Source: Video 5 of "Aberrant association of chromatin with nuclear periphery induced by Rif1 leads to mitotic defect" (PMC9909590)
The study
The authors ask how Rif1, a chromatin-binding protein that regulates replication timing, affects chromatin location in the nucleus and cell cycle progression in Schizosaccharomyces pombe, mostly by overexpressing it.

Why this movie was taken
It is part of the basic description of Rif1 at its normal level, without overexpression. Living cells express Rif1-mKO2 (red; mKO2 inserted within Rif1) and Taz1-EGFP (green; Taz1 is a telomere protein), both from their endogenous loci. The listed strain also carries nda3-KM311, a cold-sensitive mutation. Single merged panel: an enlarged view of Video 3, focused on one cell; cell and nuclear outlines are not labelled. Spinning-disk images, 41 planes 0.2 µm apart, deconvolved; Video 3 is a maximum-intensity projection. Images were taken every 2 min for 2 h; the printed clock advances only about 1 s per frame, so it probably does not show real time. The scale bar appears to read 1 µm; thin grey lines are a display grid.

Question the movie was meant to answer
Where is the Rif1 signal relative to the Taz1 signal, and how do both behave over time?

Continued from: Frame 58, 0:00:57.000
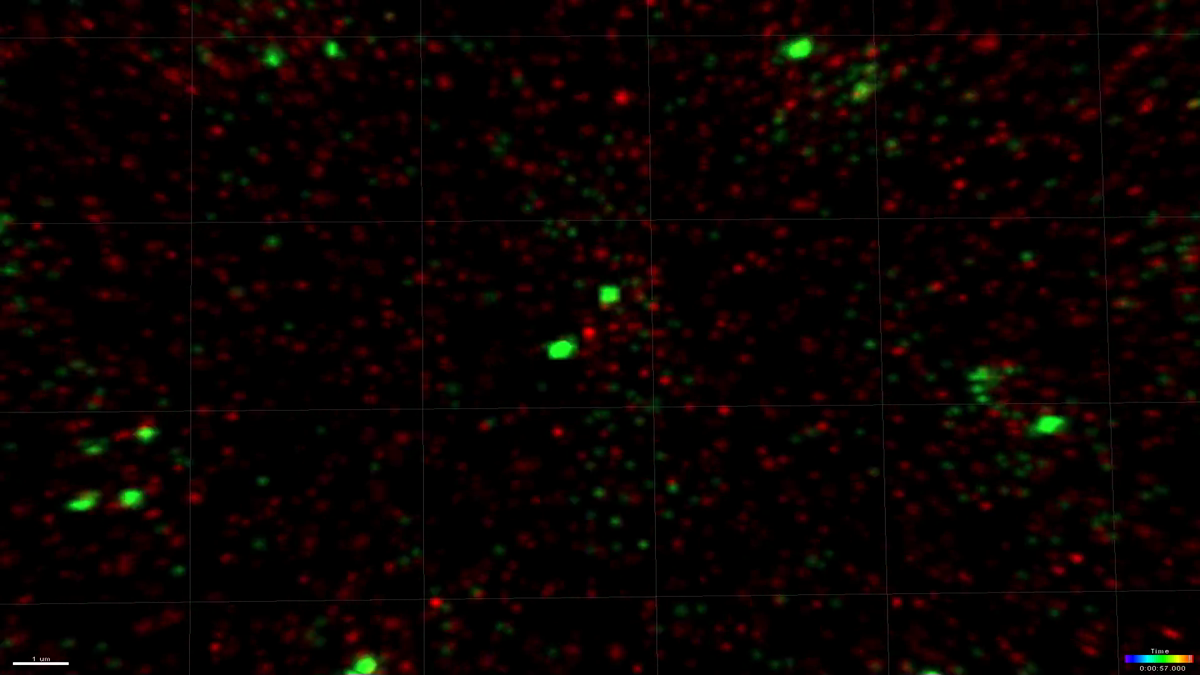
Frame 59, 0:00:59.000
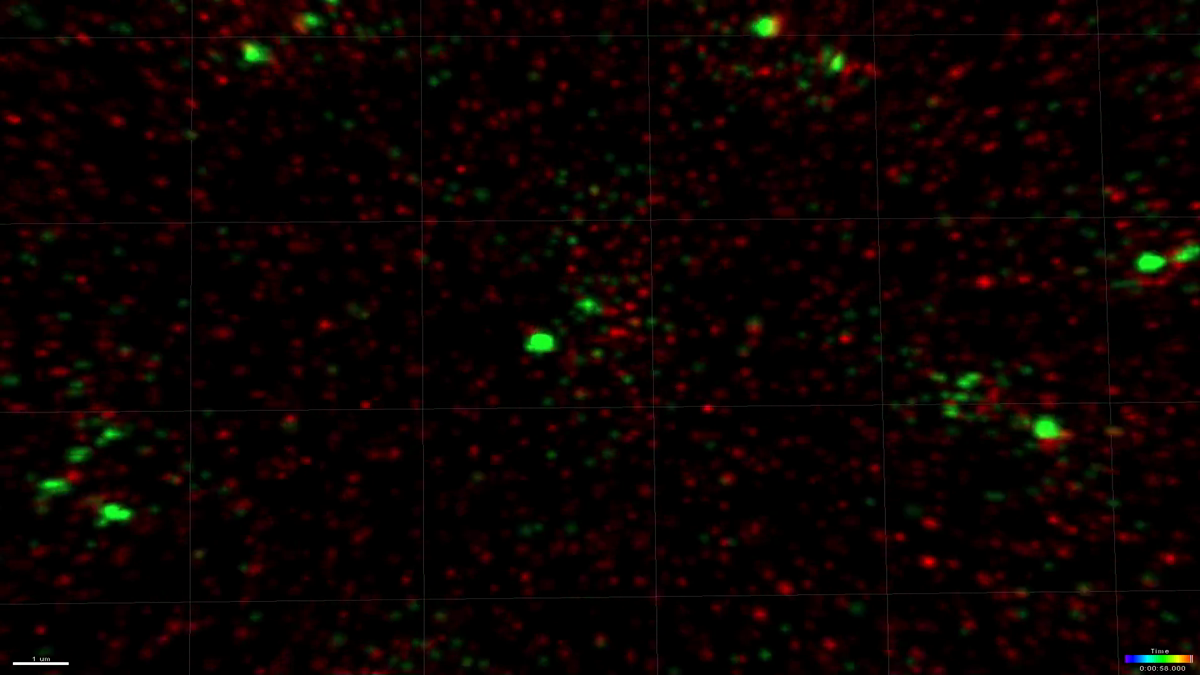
Telomeres still sit in a few groups per nucleus as the recording nears its end, and Rif1 again changes how closely it lies with Taz1. In the nucleus whose compact Taz1 focus carried little Rif1, Rif1 now overlaps one side of that focus, while the looser group becomes a sharper Taz1 focus with less visible Rif1. The groups stay about 1.4-1.5 µm apart, so this association varies without obvious regrouping. Rif1 also reappears at the edge of another nucleus's dominant focus, so its near absence in my last note was temporary. With Rif1 now so faint, changing focus or a passing speckle could account for both.

In the two-group nucleus, spacing falls from about 1.6 to 1.2 µm and the second group dims, as it did before recovering earlier; tilting in depth is a likely cause. The four-focus nucleus remains unclustered. A nucleus entering view has two Taz1 groups about 0.7 µm apart, with Rif1 alongside. Nuclei move only about 0.1 to 0.7 µm, if my matches hold, and none divides.

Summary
In fission yeast, Taz1 binds telomeric repeats and recruits Rif1; other work also places Rif1 at arm sites, where it restrains late origins. At first, the central nucleus keeps one dominant Taz1 cluster overlapped by Rif1, plus smaller telomere groups and nearby Rif1 patches. Between clock 0:06 and 0:13, the cluster disperses and two sets separate, best explained by mitosis with working nda3 tubulin. The sets move from about 5 to 8.5 µm apart by 0:15, both carrying Taz1 and Rif1, then draw in to about 7.5-8 µm by 0:23. Until 0:41, telomeres regroup unevenly and reversibly, probably while envelope anchoring is restored.

At 0:42, cells slide and the daughters can no longer be followed. Other nuclei then keep a few changing telomere groups, with no visible division, until the last frame, whose clock reads 0:58. At 2 min per frame, separation takes minutes and regrouping tens of minutes. Throughout, Rif1 at telomeres fades across the wider field to about half its starting level while Taz1 holds steady, most likely bleaching. Spindle, envelope and S phase are unmarked.

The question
The movie answers partly. Rif1 repeatedly overlaps, touches or lies within about 1 µm of Taz1, but the two are not identical. In the wider field (Video 3), most bright Taz1 foci carry Rif1 well above background, roughly nine in ten early on. At 0:00, Rif1 overlaps one side of the main cluster and extends into nearby patches. From 0:13 to 0:15, Rif1 and Taz1 disperse and travel with both separating sets, which together carry about as much of each as the mother did just before. At 0:23, one daughter has mixed foci and its sister has Rif1 beside one Taz1 focus. At 0:41, 0:51 and in the last frame, strong Taz1 foci often have only edge-associated or little visible Rif1, but Rif1 has faded by then.

The movie supports close association and inheritance by both daughters. Projection, Rif1 fading and speckle, and the broken track prevent full colocalisation measurement, proof of Rif1 release or following a full cycle.

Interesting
1. A dense Rif1 body forms beside the telomere cluster by 0:06 and disappears before the sets separate. It could be arm or subtelomeric chromatin gathering before mitosis. Confidence is low: this is one cell. Test many cells with Rif1, a subtelomeric tag and a spindle marker, and delete taz1 to ask whether the body needs telomeric recruitment.

2. Telomeres regroup slowly and reversibly, and the daughters differ (0:23-0:41). Envelope attachment may be rebuilt in steps. I am fairly confident of incomplete regrouping, but not of a consistent sister difference. Track telomeres in 3D with an envelope marker, with and without Bqt4, an envelope protein that anchors telomeres.

3. Telomere-bound Rif1 seems to survive mitosis without bulk loss: summed over the nucleus, Rif1 and Taz1 hardly change as the cluster scatters and splits (0:06-0:15). Confidence is moderate for this cell. By contrast, the later variation in Rif1 contact among compact Taz1 foci is mostly confounded by fading. Test with swapped fluorophores, single-tag controls, bleaching correction from non-dividing neighbours and Rif1 FRAP with an S-phase marker.

